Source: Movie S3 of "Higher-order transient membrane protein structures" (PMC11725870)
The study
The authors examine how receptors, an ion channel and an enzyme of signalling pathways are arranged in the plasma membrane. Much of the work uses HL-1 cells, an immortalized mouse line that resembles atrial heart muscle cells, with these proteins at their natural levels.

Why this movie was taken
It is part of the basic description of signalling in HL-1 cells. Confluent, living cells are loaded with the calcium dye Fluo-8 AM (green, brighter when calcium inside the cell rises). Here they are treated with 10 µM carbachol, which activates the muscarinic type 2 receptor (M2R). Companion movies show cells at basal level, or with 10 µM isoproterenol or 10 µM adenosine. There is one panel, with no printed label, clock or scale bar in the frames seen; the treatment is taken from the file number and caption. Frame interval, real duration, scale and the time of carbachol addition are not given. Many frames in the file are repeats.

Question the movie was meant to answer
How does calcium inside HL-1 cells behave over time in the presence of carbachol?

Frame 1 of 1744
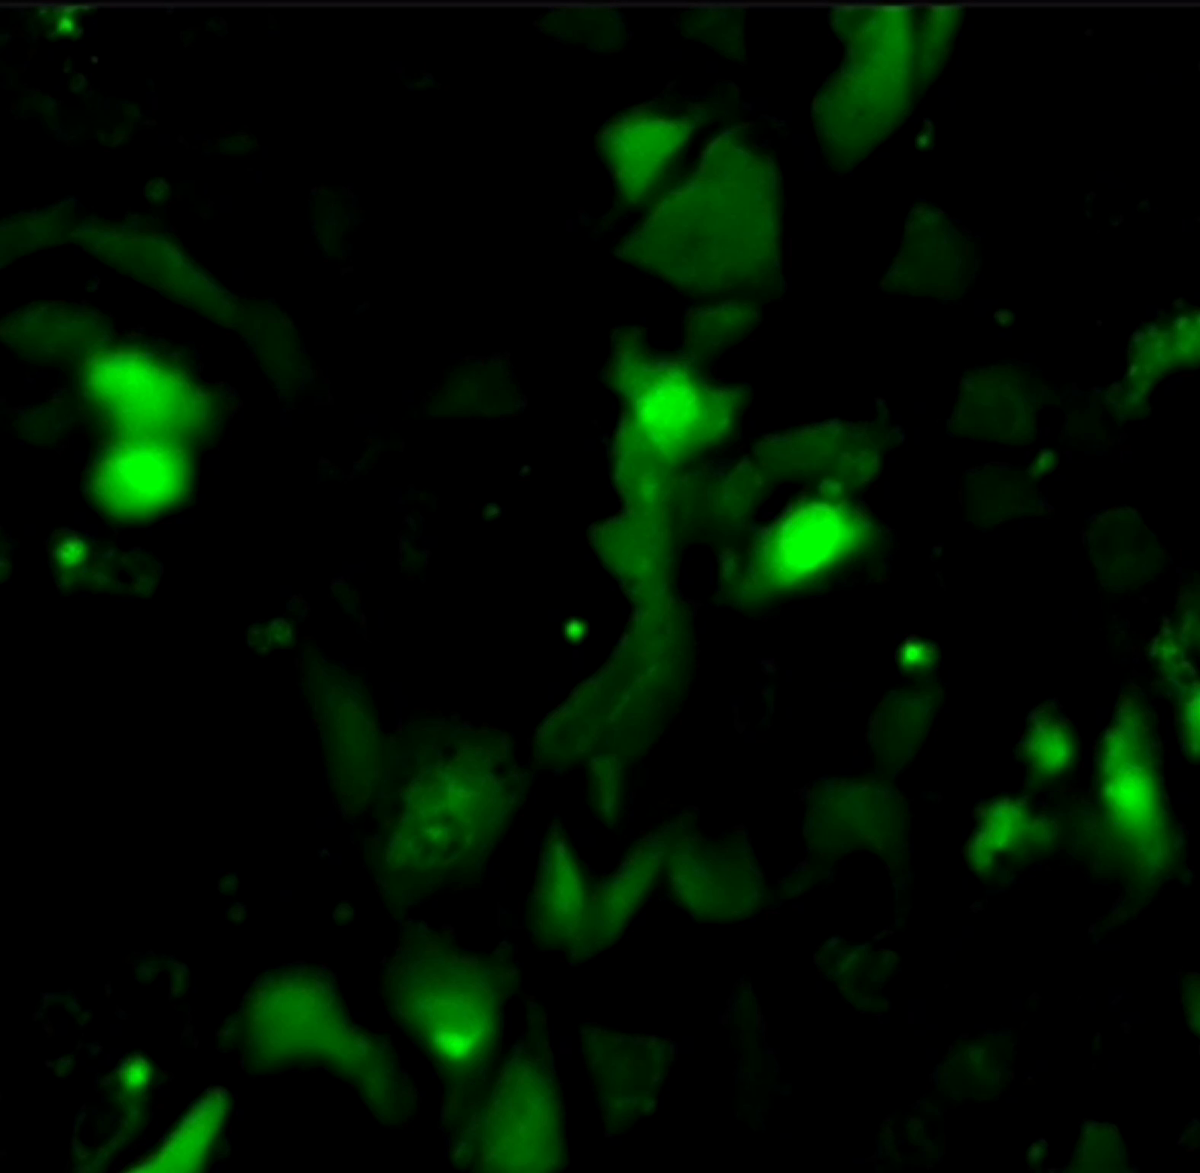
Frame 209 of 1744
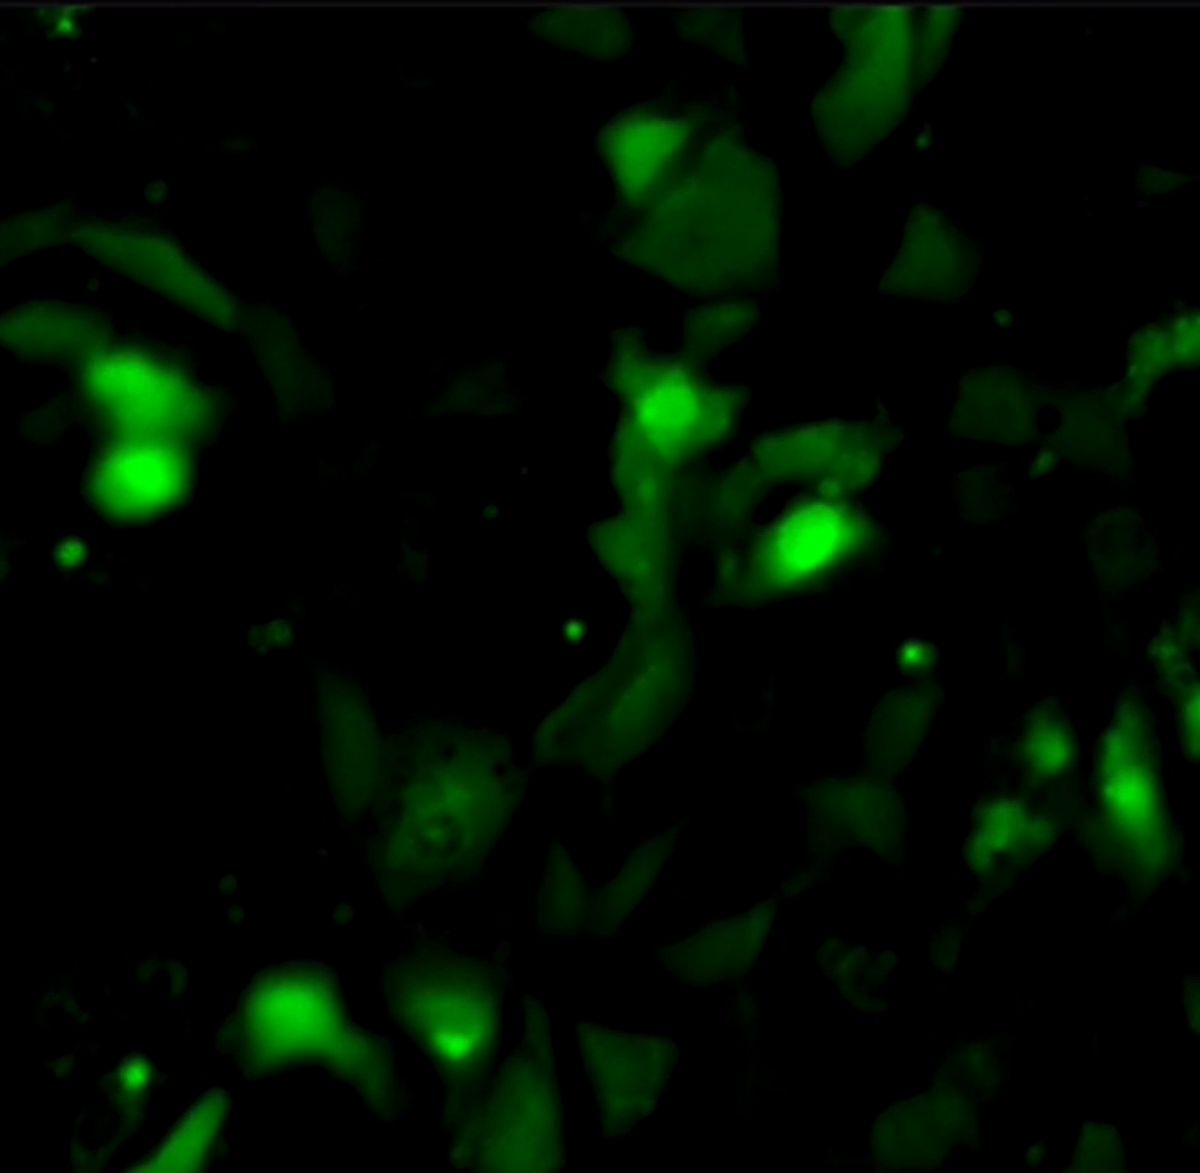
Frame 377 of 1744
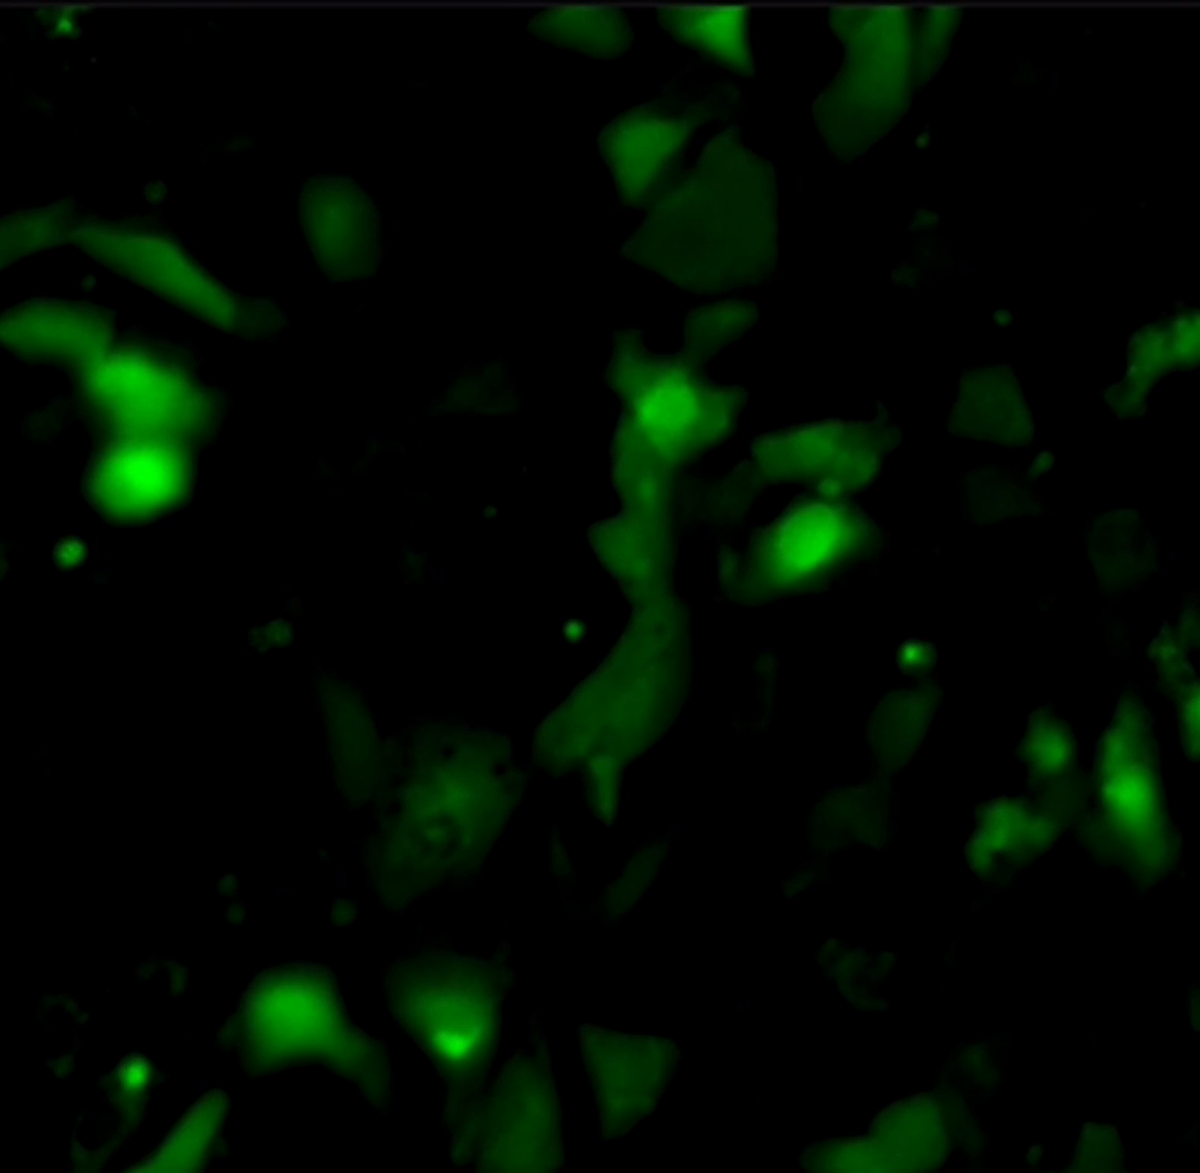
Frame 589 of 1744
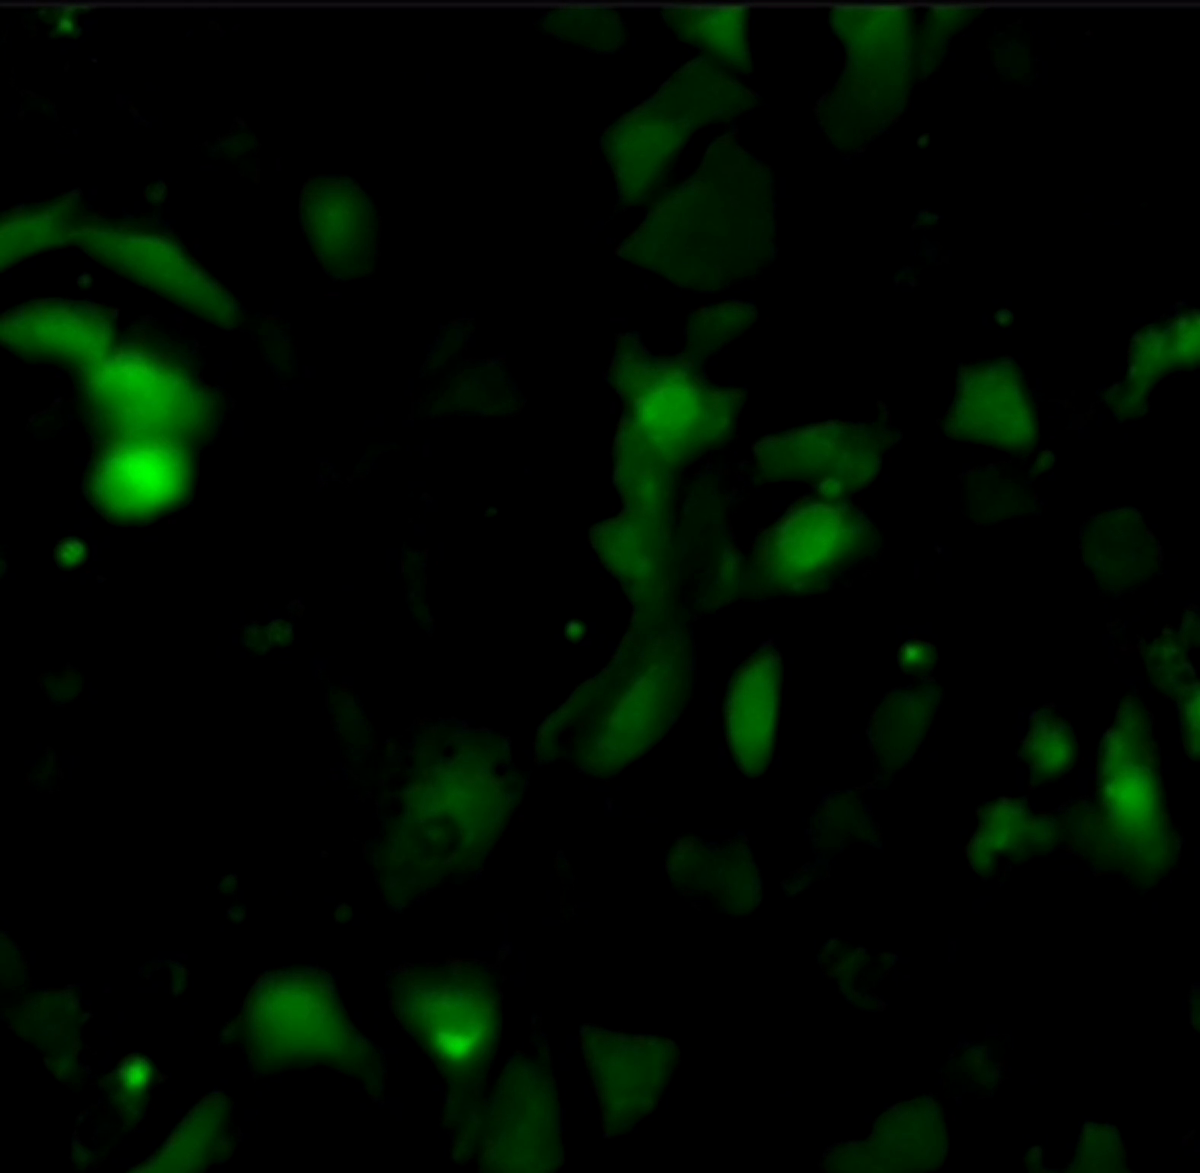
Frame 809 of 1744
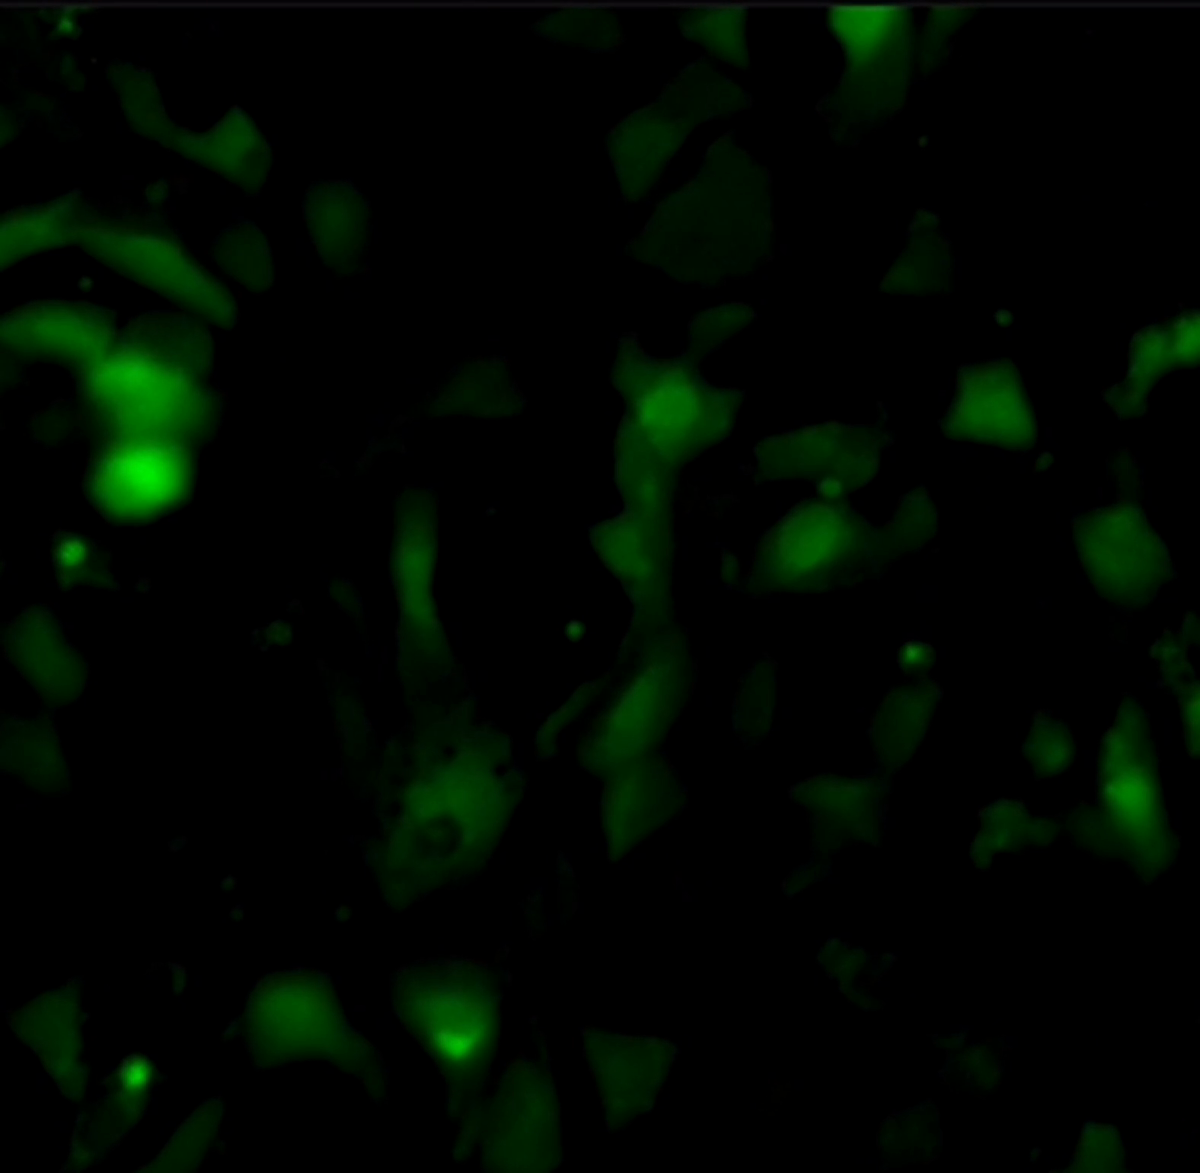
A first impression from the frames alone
The movie may open in the aftermath of an unrecorded shared calcium rise, making the first quiet interval much longer than the second. Seen: at frame 1 the V pair, the column's foot process and the arched cell are lit together and fade over about 100-250 frames. The same set, with nearly the same outlines, is lit at 945-953 in the plateau after the first recorded shared rise, and much of it then fades, although the arched cell brightens again. Inference: frame 1 may lie some tens of frames after an earlier shared rise, so the early dimming is recovery. The first interval would then be over 880 frames, against about 507 between the two recorded rises. Shortening intervals would fit carbachol restraint weakening through M2R or GIRK desensitization, which is known in other preparations. Against it, the arm of cells above the elongated cell is faint at frame 1 but bright after the recorded rise, so the match is partial. Handling during carbachol addition could also have caused an earlier rise.

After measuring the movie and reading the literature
Carbachol movie's opening shows no earlier shared rise
A few heart-like cells are lit and then fade at the start of the one carbachol movie, but the sheet as a whole does not behave as it does in the recovery after its two shared calcium rises, so the opening gives no evidence of an unrecorded shared rise shortly before.

What cannot be tested comes first: the frames before frame 1, the time carbachol was added, and any receptor or channel cause.

HL-1 cells normally fire as a sheet; in the basal and isoproterenol movies, 72-90% of lit pixels rise together. In the single carbachol movie this happens twice, near frames 880 and 1385-1390. The first reader saw a V-shaped pair, a neighbour, an arched cell and a small process lit at frame 1 and fading, with similar outlines after the first shared rise, and proposed an earlier, unseen rise.

For the V pair and the process this is seen: they fade, and their outlines return at 946-1000. The other two of the four do not fit. The neighbour is absent after the first rise and lights on its own near frame 600. The arched cell brightens until about frame 80. Across the field, 6 of 51 lit patches lose most of their signal by frame 250, and they are no more often lit after the shared rises than patches in general (4 of 6 against 80 of 97).

The whole sheet is the better test. During recovery from both recorded rises nearly all change is downward: 58 patches fall and 4 rise at frame 945, 45 and 0 at 1145, 64 and 1 at 1457. From frame 1, 16 fall and 9 rise, as in quiet times. The isoproterenol movie, which opens mid-recovery, shows the expected result, 69% of lit pixels falling and none rising. Right after a rise the bias is weaker (43 to 26), but then all 97 patches are active, against 58 at frame 1. About 400 frames after a rise the test goes blind, so an earlier rise at that distance stays open.

Some results lean the other way. The opening fade has a small match to the second recovery (0.13 in blocks, 0.19 in patches), comparable with what a quiet window gives (0.16 in blocks), and the two recoveries match one another only moderately. 45 of 85 recruited patches are lit at frame 1, slightly above the quiet 37-42.

The plain account, inferred, is that single cells run slow, unsynchronised calcium transients between shared rises, with some dye loss or bleaching. Only one interval is bounded by two recorded rises, so there is no trend. Intervals also vary in isoproterenol (52-136 frames), and Gi-coupled agonists are known to make pacemaker cells slow and irregular. 

The paper says only that carbachol slows oscillations; Fig. 1B starts flat and does not match this movie's trace. Nothing new remains.

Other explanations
A. Frame 1 tens of frames after a shared rise (the reader's reading). For: V and foot outlines, 2 of 4 named parts. Against: 9 up to 16 down of 58 active patches, flat mean, 45 of 85 recruited patches lit against 72 at 946; arm and elongated cell dark at frame 1 (3.8 and 2.3, against 57 and 70 at 946). About 3%.
B. An earlier shared rise about 400 or more frames before frame 1. The pattern and rise/fall tests are blind there (frame 1320 looks much like frame 1 in up/down balance). For: mean falls 14.0 to 7.7 over 750 frames; cells beat before the drug in this line. Against: no positive sign; frame-1 lit pixels predict persistence after the rises weakly (AUC 0.61; 0.56-0.66 at quiet times; 0.87 at 1550). Left open; about 25%, compatible with the claim kept.
C. A rise caused by handling. Untestable, time of addition absent. About 5%.
D. Bleaching, dye loss or focus. May add to the field decline; cannot alone make 9 patches rise while 16 fall. Not measured separately.
E. Shortening intervals through receptor or GIRK desensitisation. Only 1 interval (about 505 frames) is bounded by two recorded rises; the mechanism is untested. Intervals vary without carbachol: S2 52-136 frames, S1 102-150 among its main rises (smaller late ones at 27-81). S4 147, 162, 267, 591 lengthens, but its five steps raise only 30-39% of lit pixels, so it is weak counter-evidence. Under 5% as something shown here.

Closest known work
Nearest opened: PMC9730041 (passages). Adenosine 10 µM lengthens and makes irregular the cycles of single rabbit sinoatrial cells, and it cites the same for acetylcholine. Same: a Gi agonist gives slow, irregular firing. Differs: cell type, single cells, adenosine. Left as new here: nothing; irregular slow activity is expected and the proposed shortening is not shown. PMC11725870 (source): same cells and drug, slowing only. PMC7063087 (passages): carbachol slows pacemaking through cAMP/PKA and IKACh; the desensitisation passages returned concern beta receptors and GRKs. PMC3605596 (passages): M2R in all HL-1 cells, no relevant calcium result. Other search hits were seen as titles and openings only; none described this effect in HL-1.

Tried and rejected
Raw correlation with frame 1: dominated by drift and always-bright cells. Fade-map matching alone: weak control within S3 (recoveries match 0.36-0.50 in blocks, at most 0.31 in patches) and a small positive start-to-second-recovery value, so it supports but does not decide. My earlier wording that falling always outnumbers rising by over seven to one after a rise was too wide: within about 20 frames of the rise it is 43 to 26, and by 1320 it is 15 to 4; narrowed. S4 steps as shared rises: only 30-39% of lit pixels rise. Repeats: nearly all sampled frames differ. Saturation: 0.16% of blocks at frame 1. A check failed on syntax and was rerun as a check.

